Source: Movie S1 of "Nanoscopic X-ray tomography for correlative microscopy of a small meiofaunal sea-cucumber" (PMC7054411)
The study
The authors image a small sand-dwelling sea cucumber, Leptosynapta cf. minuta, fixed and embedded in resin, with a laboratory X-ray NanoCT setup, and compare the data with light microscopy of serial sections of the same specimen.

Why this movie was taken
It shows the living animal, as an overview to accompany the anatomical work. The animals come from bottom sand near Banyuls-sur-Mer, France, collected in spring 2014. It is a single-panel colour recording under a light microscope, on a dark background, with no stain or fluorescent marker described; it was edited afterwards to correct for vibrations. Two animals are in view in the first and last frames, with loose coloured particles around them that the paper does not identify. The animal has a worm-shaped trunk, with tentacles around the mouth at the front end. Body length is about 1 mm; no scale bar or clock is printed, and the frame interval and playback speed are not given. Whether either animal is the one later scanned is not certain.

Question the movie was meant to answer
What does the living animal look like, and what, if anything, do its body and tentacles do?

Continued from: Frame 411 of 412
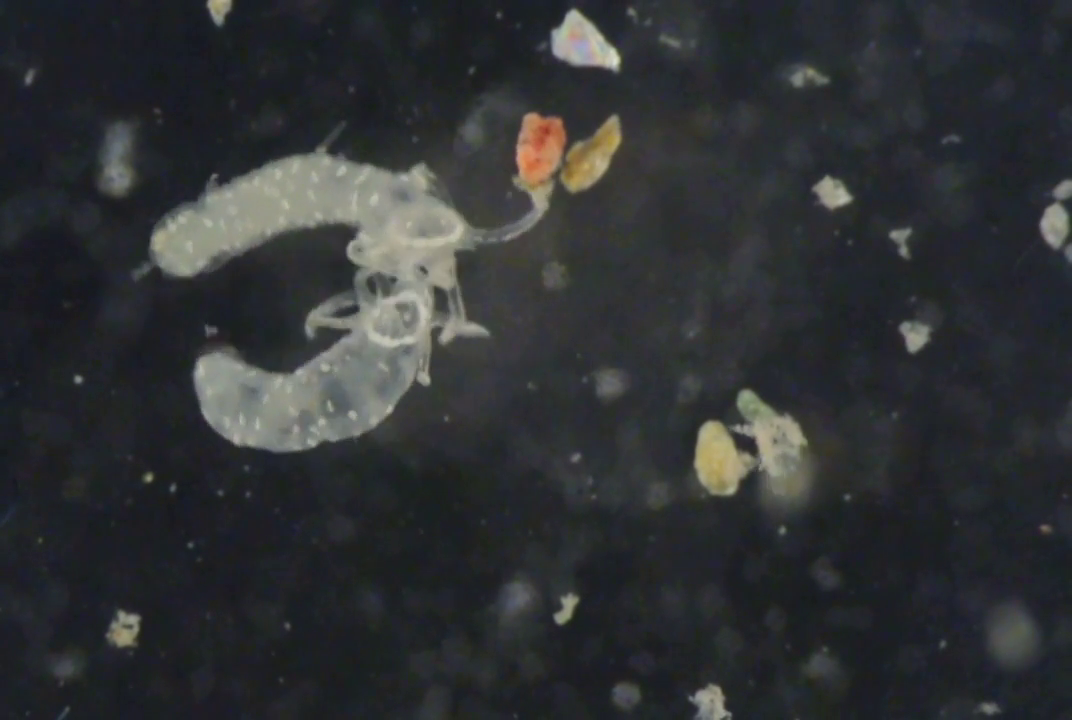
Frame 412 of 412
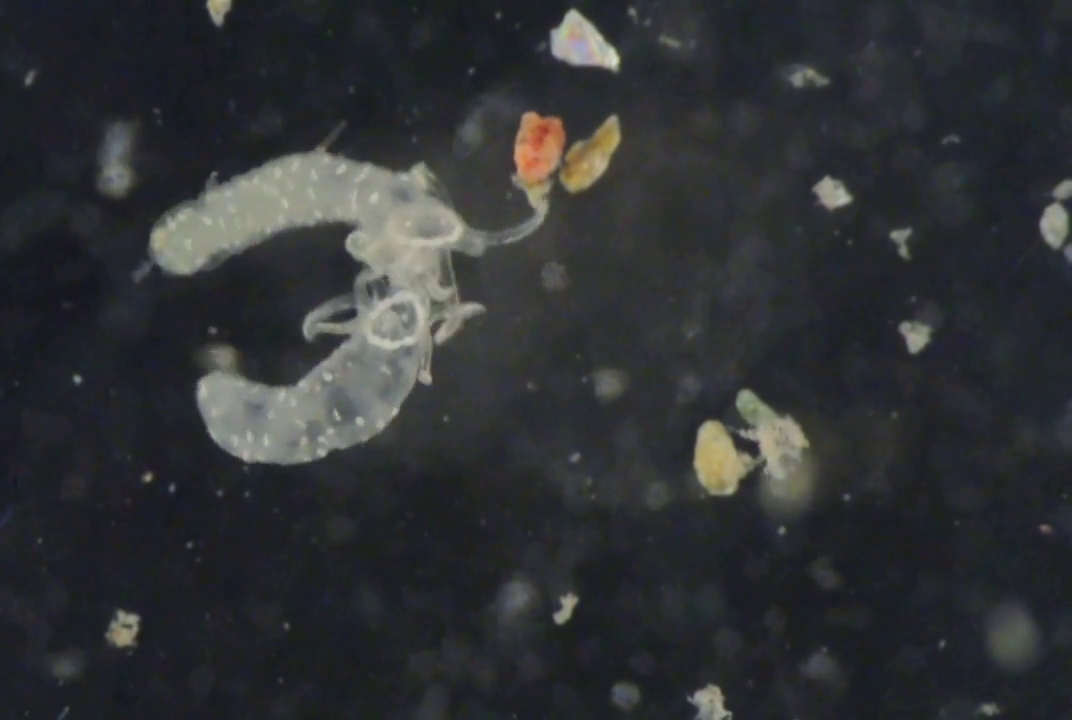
The freer animal keeps swinging its rear away from its neighbour in this last single-frame step, while its crown stays attached. Its rear and mid-trunk shift together but its ring barely moves, consistent with trunk muscle bending the body about the crown. The blurred pale body uncovered beside the rear is the grain that has lain there since the movie began, not something the animal expelled.

Between the crowns, the neighbour's long outer tentacle still reaches the freer animal's. Its two bright edges had looked like two strands. A blunt tentacle that covered part of it curls aside, probably as its wall muscles shorten on one side, and whether it had been holding on is not clear. The freer animal's outer tentacle swings up, still crossing the end of the neighbour's. The neighbour's other tentacle stays curved on the pale fragment at the reddish particle with little change, consistent with a continuing hold under low tension. No feeding is visible.

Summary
A fluid-filled trunk and adhesive, water-vascular tentacles work together. Tentacles extend, probe, probably stick, shorten and release separately. Trunk muscle, working around nearly constant fluid volume, probably bends the body and brings up the rear. Times are frame numbers because the frame interval is unknown. It also looks uneven: around 284–320 both animals move mainly in every second frame, so bursts cannot be read as speeds.

At frame 1 the animals lie apart with crowns spread. From about 28 a forward tentacle tip stays still while the freer animal's rear swings. By 93–156 that animal crawls: tentacle tips hold beside still grains, the crown stays ahead and the shortened trunk catches up. The other repeatedly touches and moves particles. From about 192–224 it reaches the freer animal, briefly drawing its skin to a point. The freer animal uncurls away by 262, then turns back, and the crowns meet by 283. Around 294–333 straight strands link them while contacts are exchanged. The freer trunk swings round this link one way, reverses near 307, then folds steadily toward its neighbour's flank. The grip loosens by 351 and is renewed by 411. Between 369 and 411 the neighbour brings a pale fragment to its crown, then returns it. At 412 the crowns remain together while one tentacle stays on that fragment, beside the reddish particle.

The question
The movie answers clearly for appearance and general activity, and partly for function. The living animals have translucent, speckled, worm-shaped trunks, a pale ring (probably calcareous) behind the mouth and a crown of independently moving tentacles (1, 156, 283). Their trunks bend, shorten and lengthen (156, 333, 389), and their tentacles extend, fold, move particles and contact the other animal (34, 224, 283, 369). Fixed tips during body movement support tentacle-assisted crawling (104–156). Adhesion is inferred, as no glue is visible. Feeding remains unresolved: a particle reached one crown (373–389), but swallowing was never seen. Speeds, forces and the identity of the scanned specimen cannot be determined.

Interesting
1. The animals renew crown-to-crown contact after separating (283–333, 411–412). Contact is very likely; its purpose is unknown. It could be chemical or tactile exploration, or incidental sticking in a small dish. Film many pairs with side views, comparing live partners with inert models and partner-conditioned water.

2. The neighbour carries a fragment to its crown, returns it and then keeps a tentacle on it (369–412). I am fairly sure of the transport, but not whether it scraped off food or was only sampling; the lasting touch argues against simple rejection. Offer clean and biofilm-coated grains, some with fluorescent coatings, and look for label in the gut.

3. The neighbour's trunk looks more uniformly opaque, while the freer animal's shows darker internal patches (283, 333, 412). This could reflect gut contents, reproductive state, body-wall thickness or contraction. I am confident of the contrast but not its cause, since depth and lighting also matter. Image relaxed animals under matched light, before and after starvation, then section the gut and gonad.

